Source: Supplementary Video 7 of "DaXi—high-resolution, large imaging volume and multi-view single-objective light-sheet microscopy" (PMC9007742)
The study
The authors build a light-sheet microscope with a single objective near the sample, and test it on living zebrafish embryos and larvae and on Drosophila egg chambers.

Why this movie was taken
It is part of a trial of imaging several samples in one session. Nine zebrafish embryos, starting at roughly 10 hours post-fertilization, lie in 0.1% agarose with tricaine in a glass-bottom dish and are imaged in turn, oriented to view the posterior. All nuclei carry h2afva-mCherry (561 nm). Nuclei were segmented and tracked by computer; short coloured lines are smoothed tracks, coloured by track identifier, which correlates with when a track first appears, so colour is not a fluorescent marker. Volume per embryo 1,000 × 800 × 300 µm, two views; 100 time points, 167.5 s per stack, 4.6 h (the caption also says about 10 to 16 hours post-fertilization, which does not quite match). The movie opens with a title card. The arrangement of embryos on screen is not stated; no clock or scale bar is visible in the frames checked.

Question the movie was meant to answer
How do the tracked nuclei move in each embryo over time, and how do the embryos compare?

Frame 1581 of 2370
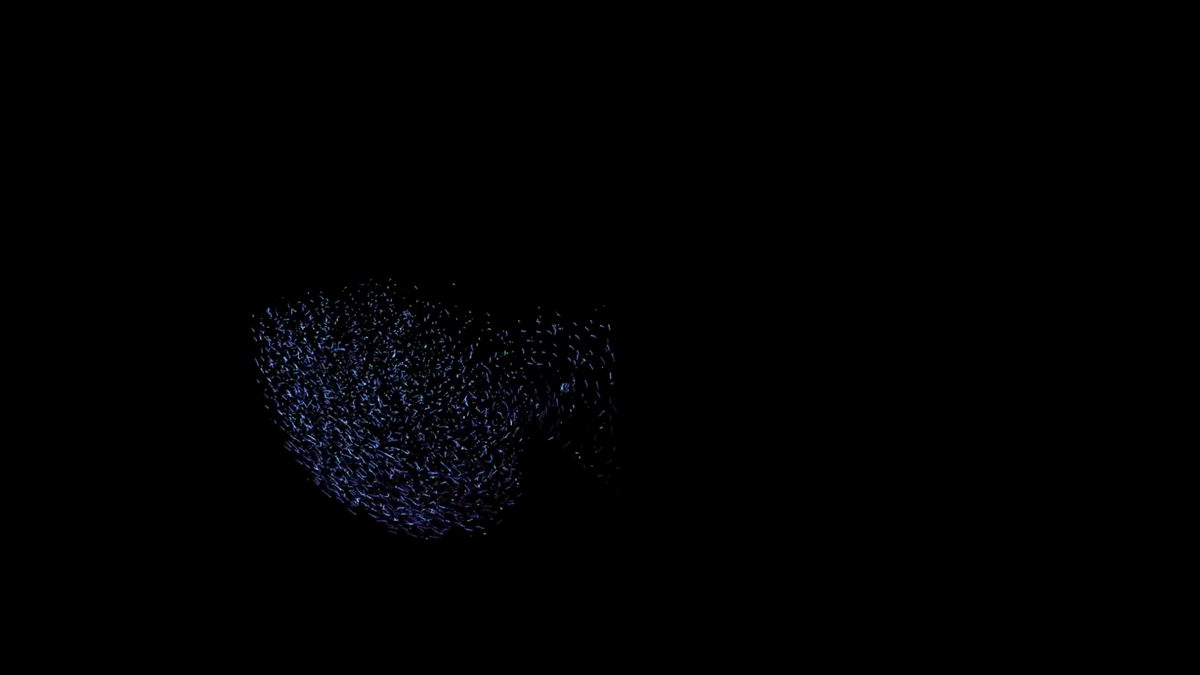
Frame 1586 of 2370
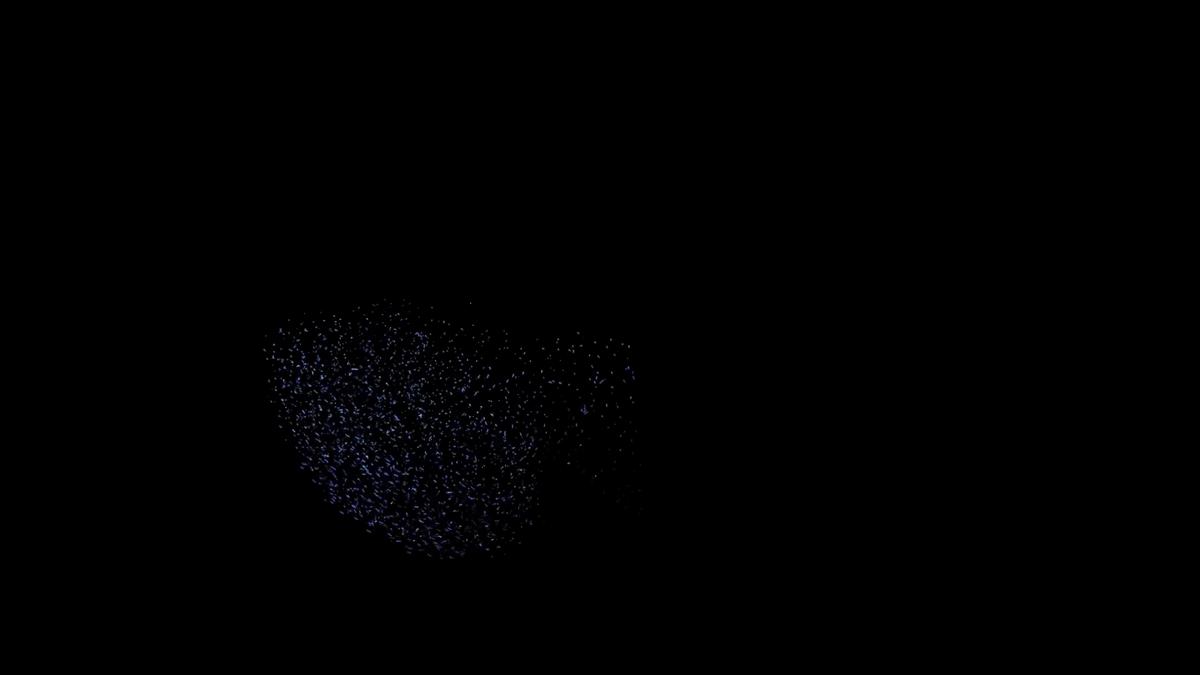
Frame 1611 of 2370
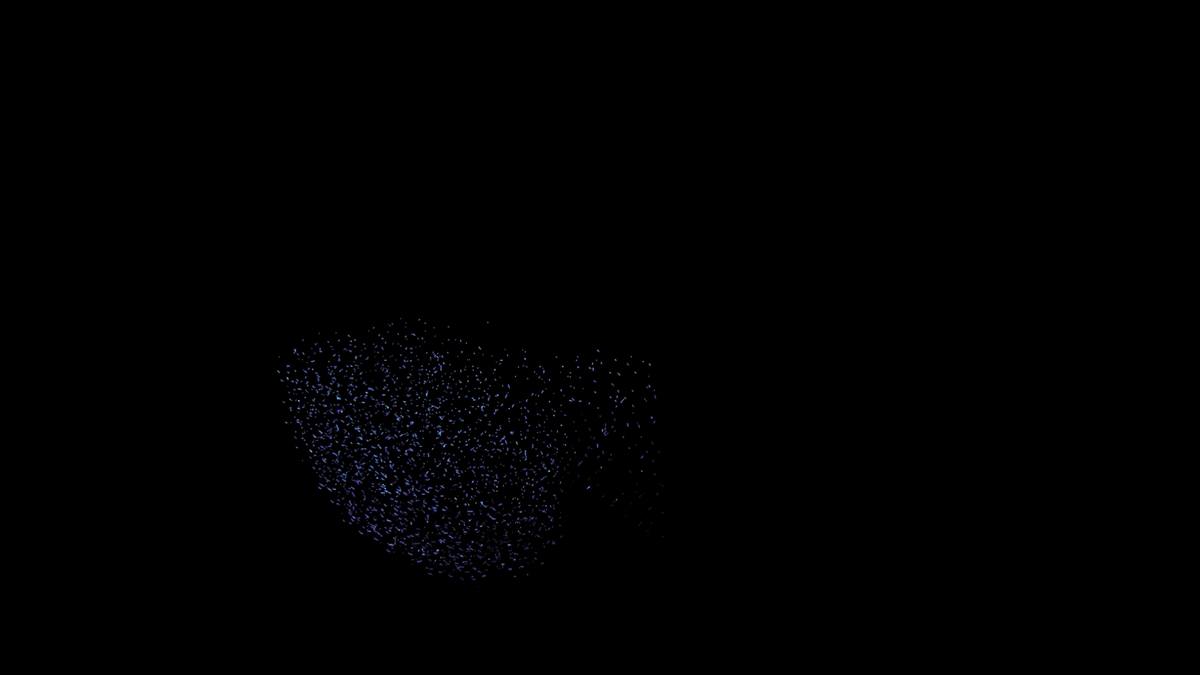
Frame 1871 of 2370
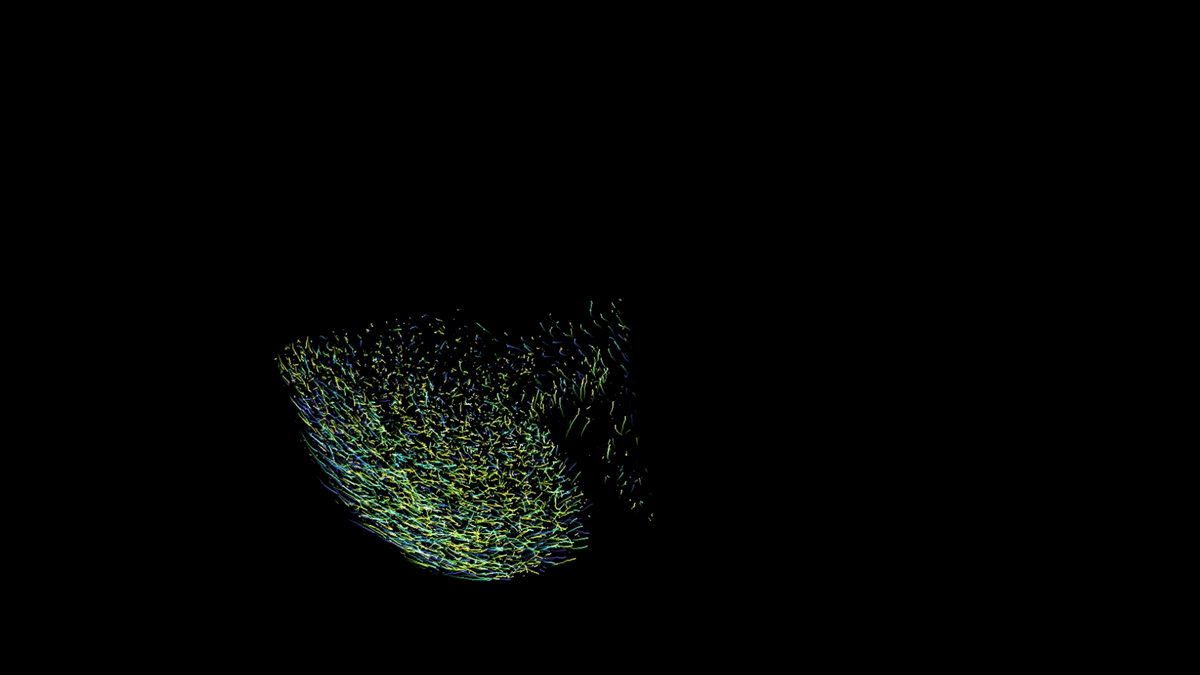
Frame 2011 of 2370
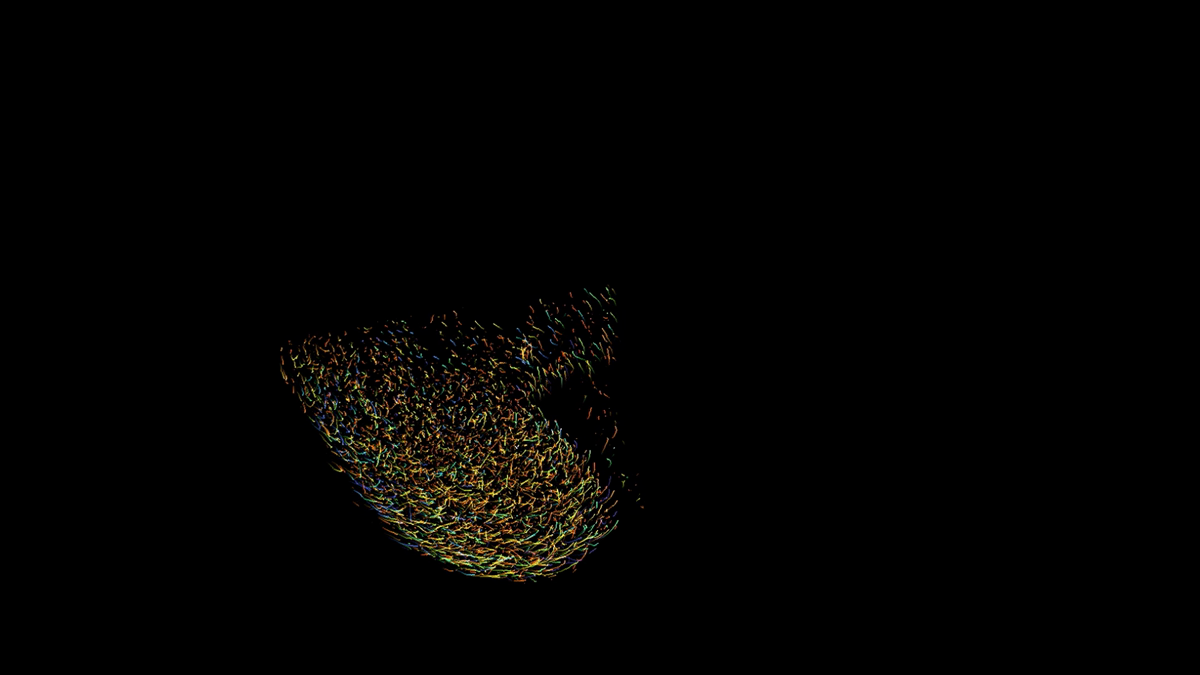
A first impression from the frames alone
Tailbud goes through three flow states: circulation, a deep broad stream, then disorder spreading from the centre outward. Seen: at 1666-1781 tracks curve around the margins of a mixed interior. At 1838-1953 long near-parallel tracks fill much of the lower body. By 2011 the centre and notch side hold short, variably oriented tracks, with only a thin aligned margin left. Known: zebrafish tailbud progenitors include ordered and disordered zones, usually described as regions along the axis. Inference: here one region seems to switch state over time, and the centre loses order before the edge does, which could be a progenitor population passing from directed supply to mixing. Whole-tailbud rotation followed by drift, new tracks with little history, or a turn into depth could look similar.

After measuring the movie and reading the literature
Tailbud flow states mostly reflect whole-tail movement
In one zebrafish embryo the tracked tail nuclei look circular, then streaming, then disordered, but most of this comes from the whole tail turning at a near-steady rate while it also shifts sideways and slows again, so it is not evidence that cells changed how they move.

The zebrafish tailbud supplies cells to the growing body, and its cells move in ordered and disordered zones. The first reader saw one embryo's tailbud circulate, stream and then become disordered, and suggested progenitors passing from directed supply to mixing. The deciding test, following nuclei in 3D after removing whole-body motion, cannot be run on rendered frames.

The sequence is partly there. In the enlarged embryo, top-left of nine, core alignment of track lines rises from 0.29 to 0.55 and falls to 0.28, while the margin stays near 0.6; a scrambled control gives about 0.10. Two details fail. A turning centre inside the tissue fits only frames 1745-1785, not the earliest part. Late disorder does not spread from the centre: the low-order zone sits at the notch side and moves into the body, and the tissue it leaves re-aligns.

A body turning about a point inside it has almost no net motion there, so random movement dominates; if the body also shifts, that point moves out and tracks look parallel. Untracked nuclei show this: rotation stays at 10-16 mrad per displayed step, whereas translation rises from near zero to about 1.1 px per step and falls to about 0.5. Flank, centre, base and tip gain and lose it together, though unevenly. This rigid motion gives 86% of the core alignment; the same motion at the wrong time, or from other embryos, gives far less. One constant amount of random movement reproduces the curve (r about 0.95), and without translation the stream disappears.

The account is limited to this embryo. Rigid motion gives at least 84% of core alignment in three of nine, 65-68% in two and under half in four, so deformation or other flow matters there. Even here it fits the margin poorly during the stream and explains only about 0.4 of nuclear flow in two intervals. Only two of nine embryos show the low-high-low course.

The authors mounted embryos in 0.1% agarose and corrected drift by displacement vectors, listed for Movie 6. They report no flow states. Tail outgrowth as cause of the turning, and drift or imperfect stabilization as cause of the shift, are inferred. The nearest work describes ordered and disordered motion states by region; nothing biological is left as new.

Conclusion: a real pattern on screen, mostly from whole-tail motion, and not evidence of a progenitor switch. A small change in cell-scale order is not excluded.

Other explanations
1. Progenitors switch from directed supply to mixing, about 4%. For: alignment change is real; neighbour exchange is unmeasured. Against: the noise needed stays 0.6-0.8 px without a jump between phases; low order enters from one side.
2. Time-varying tissue deformation (extension, shear) as main cause, about 7%; a minor part is likely. For: a linear field beats rigid motion at 1725-1765 and 1805 and at the margin; regional gain is uneven; in 4 of 9 embryos rigid motion explains under half of the alignment. Against: in this embryo's nuclei it adds only 0.01-0.09 explained variance.
3. Tracking, smoothing or end-of-movie artefact as main cause, about 3%. For: tracks are smoothed. Against: untracked nuclei show the same translation rise and fall, and alignment falls before the last frame.
4. Turn into depth, about 1% as main cause: would shorten projected tracks; not testable in 2D.

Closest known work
Nearest: PMC10413672 (opened, passages). Zebrafish tailbud cell-motion states: ordered dorsal-medial motion becomes disordered in the progenitor zone, with transient collective deviations. Same: order and disorder of tracked tailbud cells. Differs: regional states scored from distances along each trajectory; here apparent order is set mainly by rigid motion in the display frame. Left as new: no biology, only a caution about reading this movie.
PMC11845790 (opened, passages): velocity fields with two counter-rotating vortices and a stagnation point. Same: circulation with slow centres. Differs: paired vortices flanking the notochord, not one whole-field turning centre.
PMC13096779 (opened, passages): follows and registers global tailbud movement. Same: such movement needs correction. Differs: later stages, no flow states.
PMC5568629 (cited): could not be opened.

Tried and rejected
A null that shuffled connected track components was inflated by merged tracks and replaced by a cell-wise shuffle. Skeleton track length was dropped for the same reason. A first nuclei-flow script returned no output; its replacement was checked on a synthetic shift. Constancy of the windowed flow residual was dropped as evidence against mixing because it averages cells. A claim that rigid motion explains all nine embryos was rejected. Panels were not matched to fish numbers of Video 6. The grid and enlarged clip have different tilts, so nuclei were compared directly only with tracks in the grid.

